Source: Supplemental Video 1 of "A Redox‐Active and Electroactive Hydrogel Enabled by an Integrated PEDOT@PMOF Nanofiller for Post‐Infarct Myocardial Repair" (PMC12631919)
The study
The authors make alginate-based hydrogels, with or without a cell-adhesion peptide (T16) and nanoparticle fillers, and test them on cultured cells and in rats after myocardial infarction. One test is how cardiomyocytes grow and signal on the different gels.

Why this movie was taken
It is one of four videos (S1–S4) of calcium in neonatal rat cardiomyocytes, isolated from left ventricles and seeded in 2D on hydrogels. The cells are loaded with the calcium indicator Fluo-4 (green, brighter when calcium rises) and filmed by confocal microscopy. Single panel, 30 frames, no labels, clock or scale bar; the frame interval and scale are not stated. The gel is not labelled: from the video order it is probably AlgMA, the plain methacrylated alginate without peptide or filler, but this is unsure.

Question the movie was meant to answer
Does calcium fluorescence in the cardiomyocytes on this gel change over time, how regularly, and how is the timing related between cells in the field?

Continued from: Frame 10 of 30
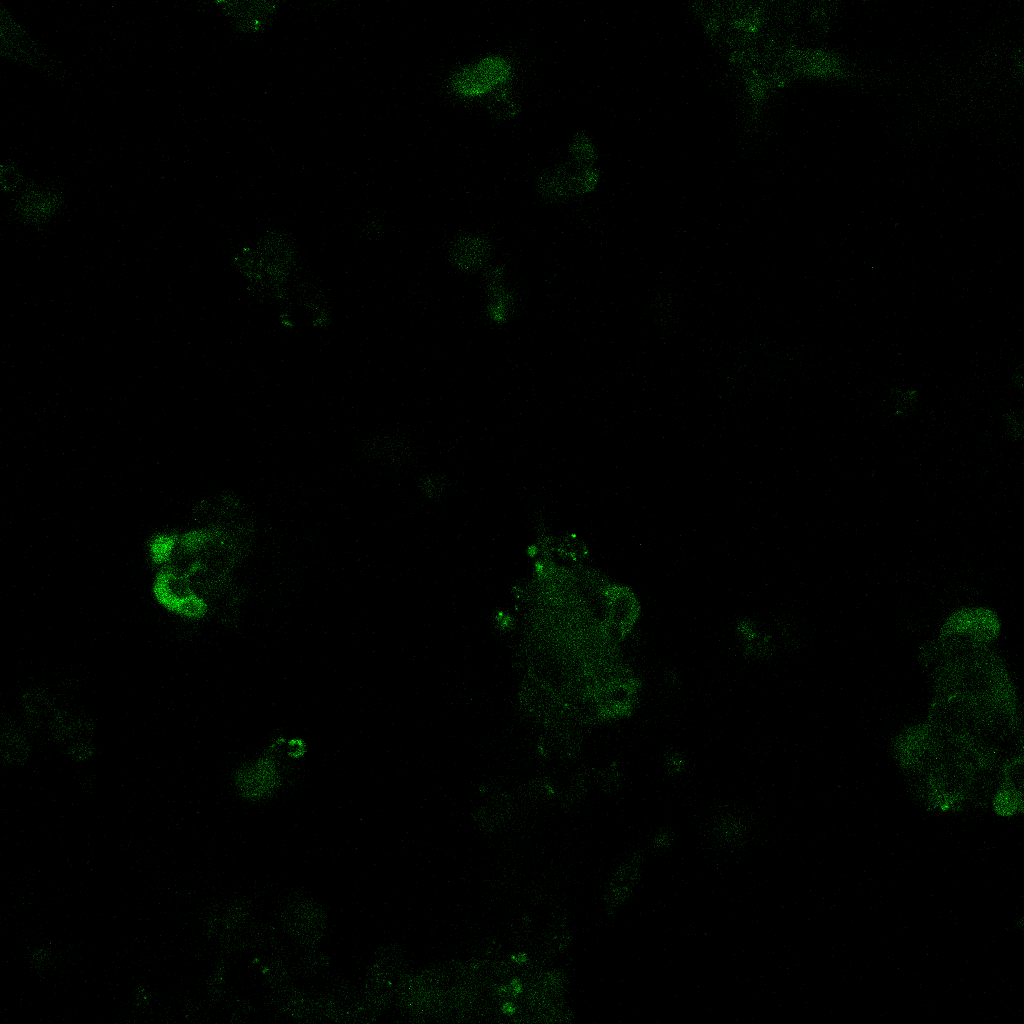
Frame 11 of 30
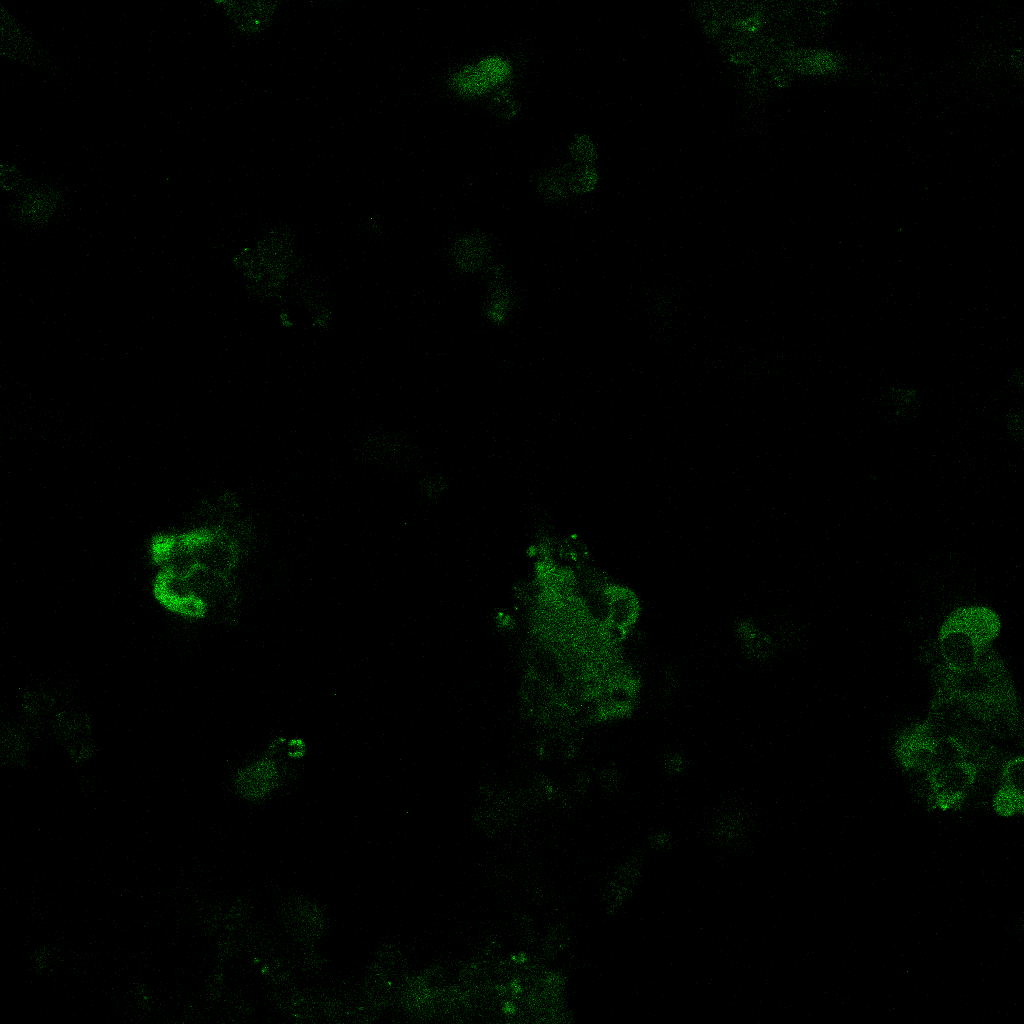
The central, right and left clumps are now in a further calcium transient, the third in quick succession. Cytosolic Fluo-4 climbs through most of the central clump, in the right clump's upper and lower lobes and along the left clump's upper arc, with a smaller gain in the crescent. It comes about one and a half frames after the previous beat, as that one did after the frame 8 beat, so the cells now fire as a short run after resting through frames 6 and 7. The repeated shared rises strengthen the case for linked onsets despite the bare gel between the clumps. The central clump brightens less than in frame 8, probably because the scan reached it later in the transient rather than because less calcium was released.

The bottom cluster gains only slightly, as it would if scanned later still. The upper-right cluster and the compact top cell hold roughly steady, still carrying the tail of their last beat.

Sharply bordered dark rounds reappear in the right clump as the cytosol around them brightens. Their own signal does not fall, so they are probably lagging nuclei or cells that do not share the rise.

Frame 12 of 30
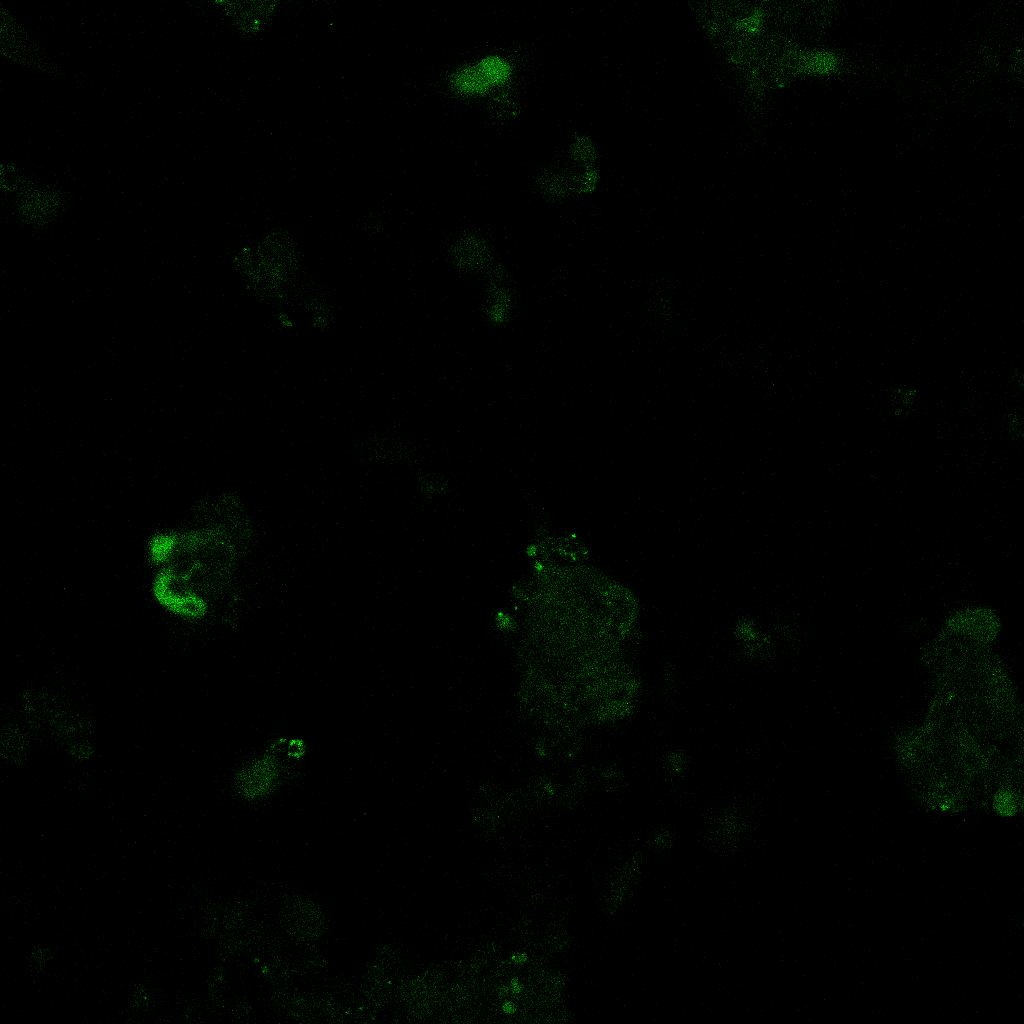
The central, right and left clumps end this transient together, as SERCA and the sodium-calcium exchanger would clear calcium after a beat. Cytosolic Fluo-4 drops across the central and right clumps within one interval, and the left clump's upper arc fades too. The left crescent and its small neighbour also fall, though only by about a sixth and a tenth from their high baselines. The central and right clumps also fell together in frame 9, which fits a shared beat.

The dark rounds and the central clump's notch merge with the surrounding signal because the bright cytosol beside them has dimmed. Their own signal hardly changes and the clumps do not spread outward, so nothing here requires cells to move back into focus.

The bottom cluster dims slightly. The upper-right cluster's lobe and the compact top cell brighten by roughly a third and a quarter, and the scan reaches these two first. They are probably showing the beat that the other clumps showed in frame 11.

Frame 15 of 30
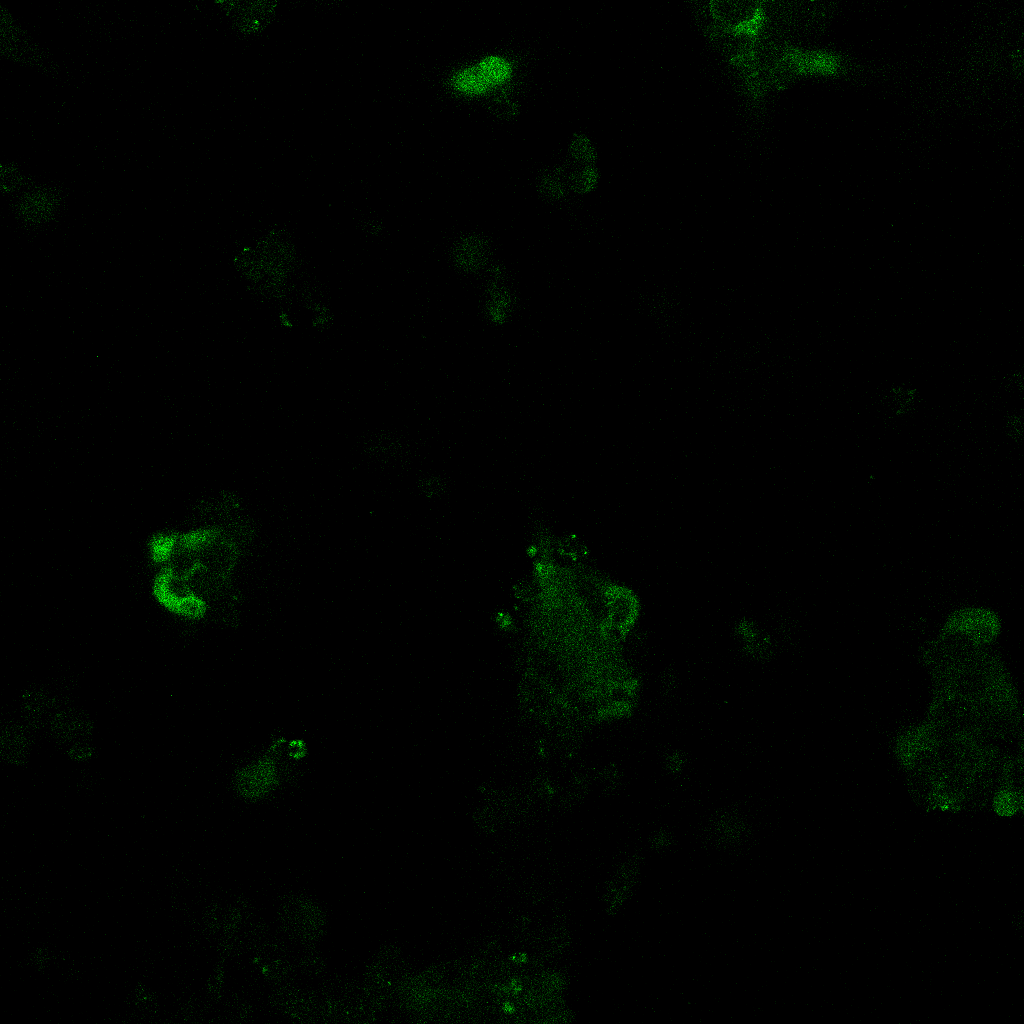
After a pause of about three frames, a beat starts in the bottom cluster late in frame 14 and reaches the rest of the field by frame 15. The bottom cluster's cytosolic Fluo-4 jumps in frame 14, when every large group scanned before it is still at rest, and is back near rest by the current frame. In frame 15 the upper-right cluster and compact top cell, scanned next, are at their brightest yet. The left clump, the central clump and the right clump, scanned later in the frame, are raised by progressively modest amounts. Bright first and fainter later is what one shared transient decaying during the scan would leave. The bottom cluster therefore probably did not fire alone.

The central clump's edge cells again stay brighter than its body, as in frame 10, perhaps because they clear calcium more slowly.

The pause itself looks real. Transients here take about a frame to decay and each group is scanned once per frame, so a missed beat would have left a raised signal. Only the strip above the left clump flared, weakly, in frame 13. The upper-right cluster and top cell dimmed together before this beat and brighten together with it.

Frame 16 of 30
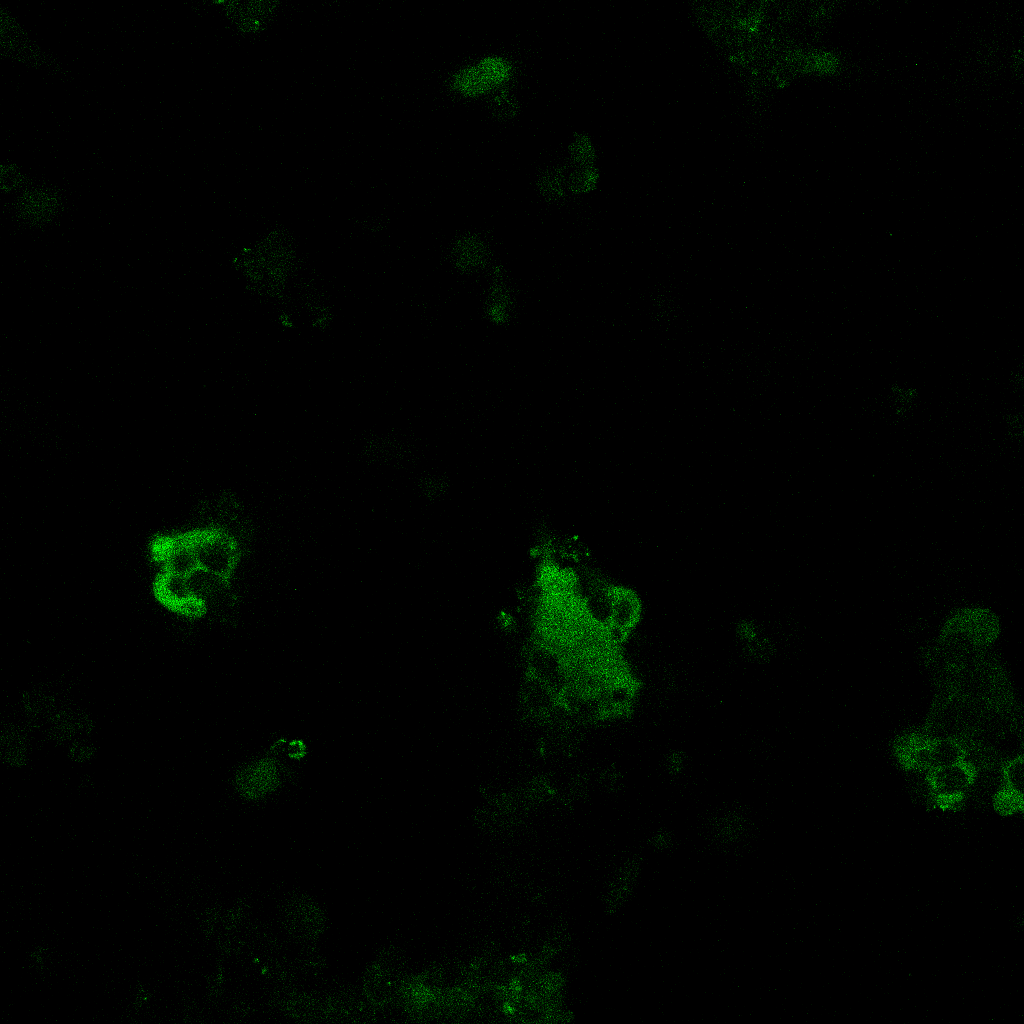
The left and central clumps fire a fresh transient, and the right clump joins while it is being scanned. Cytosolic Fluo-4 climbs strongly through the central clump's body and along the left clump's upper arc, with the crescent rising too. In the right clump the boundary between dim upper and bright lower cells is a straight line along the scan that cuts across the clump. The upper cells were imaged before they fired and the lower ones after, so the clump probably fires as one unit. It does so at least a fifth of a frame after the left clump, so the groups share a beat with a delay. Slow conduction through cells that have just fired could explain this, as the previous beat was recent.

The upper-right cluster and the compact top cell dim together. They are scanned before this beat begins, so they still show calcium being cleared after the last one. The bottom cluster brightens only modestly, as expected if it is reached late in its decay.

Granules on the central clump's margin are pulled inward again, so its cells contract. Dark rounds sharpen because the cytosol around them brightens.

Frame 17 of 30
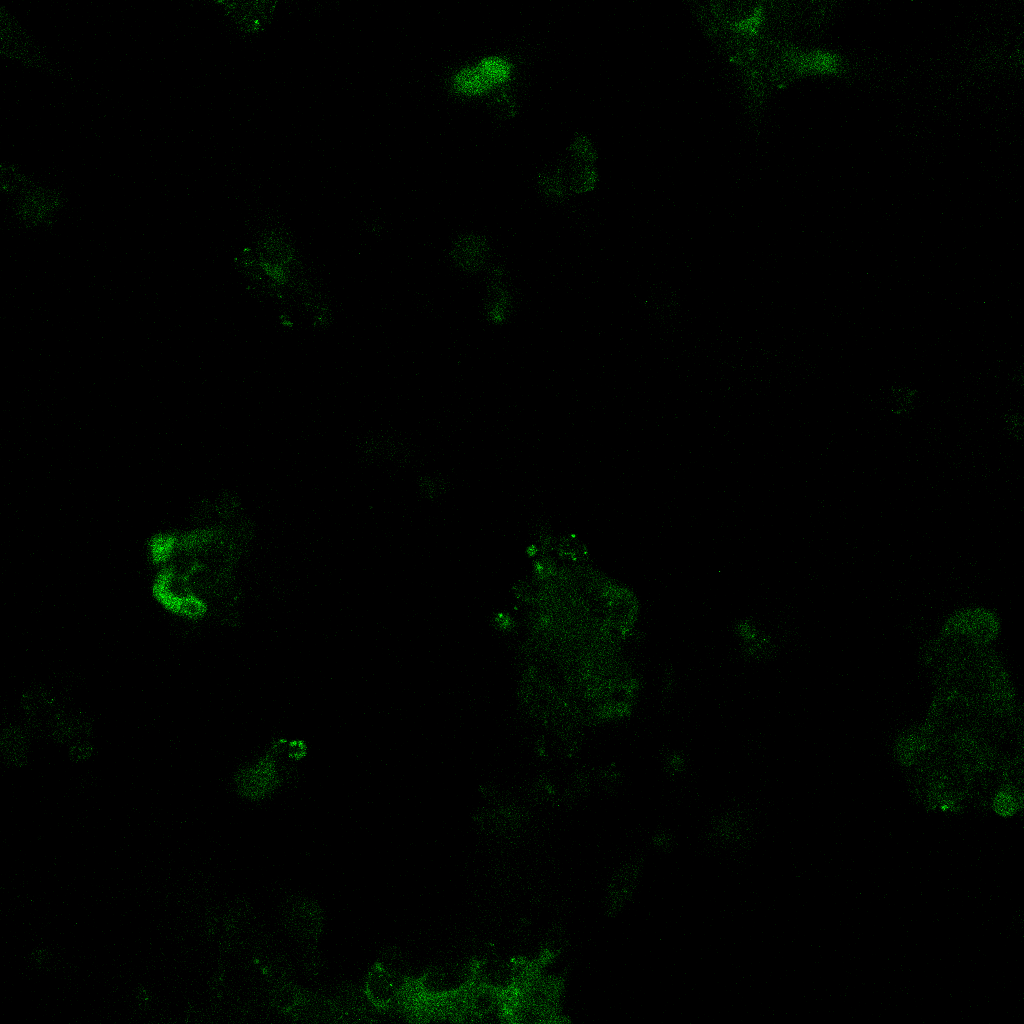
The central, left and right clumps end their transient together, and another beat starts before the scan reaches the bottom cluster. Cytosolic Fluo-4 falls through the central clump, along the left clump's upper arc and crescent, and in the right clump's lower cells, consistent with joint clearance by SERCA and the sodium-calcium exchanger.

The bottom cluster rises to a strong peak, as in frames 9 and 14. The dim group above it is again lit only in its lower part, with a straight boundary along the scan, so this is a new beat caught at its start. The cluster's modest signal in frame 16 was then the fading end of the beat before. The two beats are a little over one frame apart, close to the spacing in frames 8 to 11.

The upper-right cluster and compact top cell brighten together. They are scanned first and probably show the frame 16 beat. Their repeated gain as the central clump falls is therefore largely a result of scan order and does not need a separate pacemaker.

The strip above the left clump also flares again, so its frame 6 event was not unique.

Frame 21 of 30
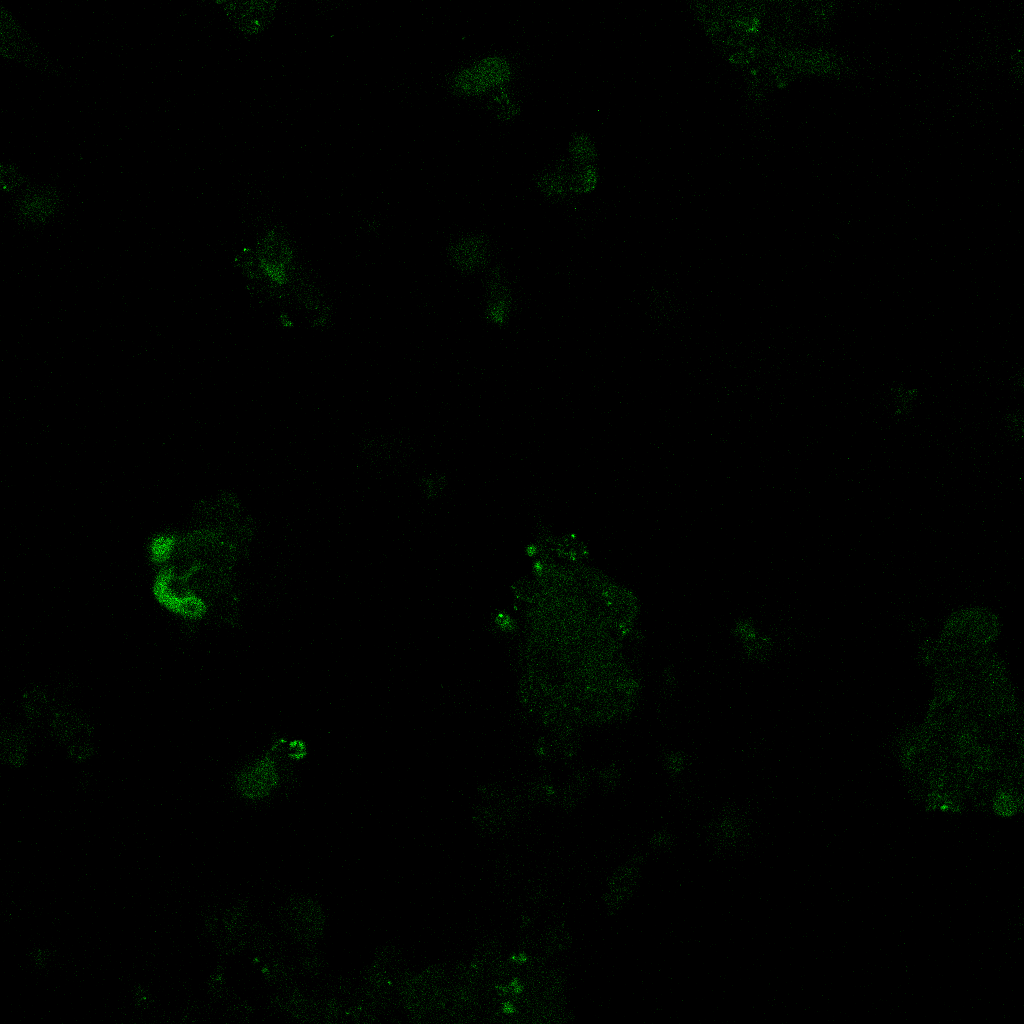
The beat that began in the bottom cluster in frame 17 passes through the other groups, and then the field rests. In frame 18 Fluo-4 brightens weakly in the right clump's upper and left lobes and the central clump's edge cells, then fades by frame 19. As in frame 10, these are samples late in a normal transient, since the bottom cluster had fired before them. The lower fringe of the upper-right cluster lights up along a scan line in frame 18, about 0.3 of a frame after the dim group fired, the same delay as in frames 9 and 10. The cluster's lobe and the compact top cell gain slightly in frame 19, then dim.

By frames 20 and 21 every large group is at rest. Each is scanned once per frame and a transient takes about a frame to clear, so beats are unlikely to have been missed and this pause is probably real. The activity therefore comes in short runs of beats separated by rests. Neonatal rat cardiomyocyte monolayers on a soft silicone can likewise pause between bursts of faster beats (PMC4452796). Isolated cells hold their brightness, so bleaching does not explain the quiet.

The strip above the left clump flares alone in frame 21, keeping its own timing.

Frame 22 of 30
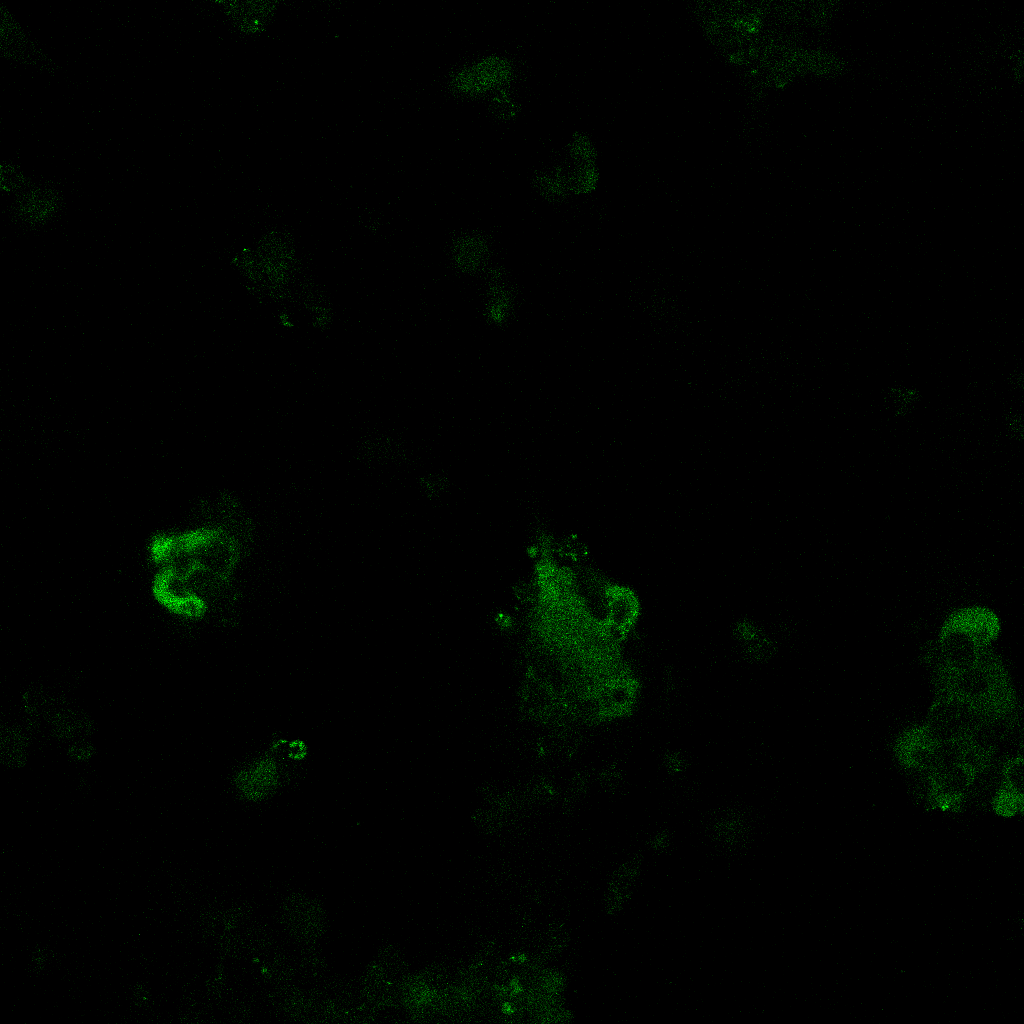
The left, central and right clumps leave their quiet spell in another strong shared calcium transient, as expected when a depolarisation triggers sarcoplasmic reticulum release. Within one interval, cytosolic Fluo-4 jumps through most of the central clump, along the left clump's upper arc and in the right clump's upper, left and lower edge cells. The whole right clump is lit, which fits it firing as one unit. All three also fired within one frame at the start of the run in frame 8, whereas the right clump lagged in frame 16 when another beat had just passed, so the delay may depend on how recently the cells fired.

The runs so far begin near frames 2, 8, 15 and 22 or slightly before. Beats within a run are about one and a half frames apart, and the rests between runs last about three and a half to five frames, so the rhythm is grouped rather than regular.

The bottom cluster brightens modestly, as when the scan reaches it late in the transient. The upper-right cluster and compact top cell were scanned before the beat and stay dim. The strip above the left clump fades, so it does not share this rise.

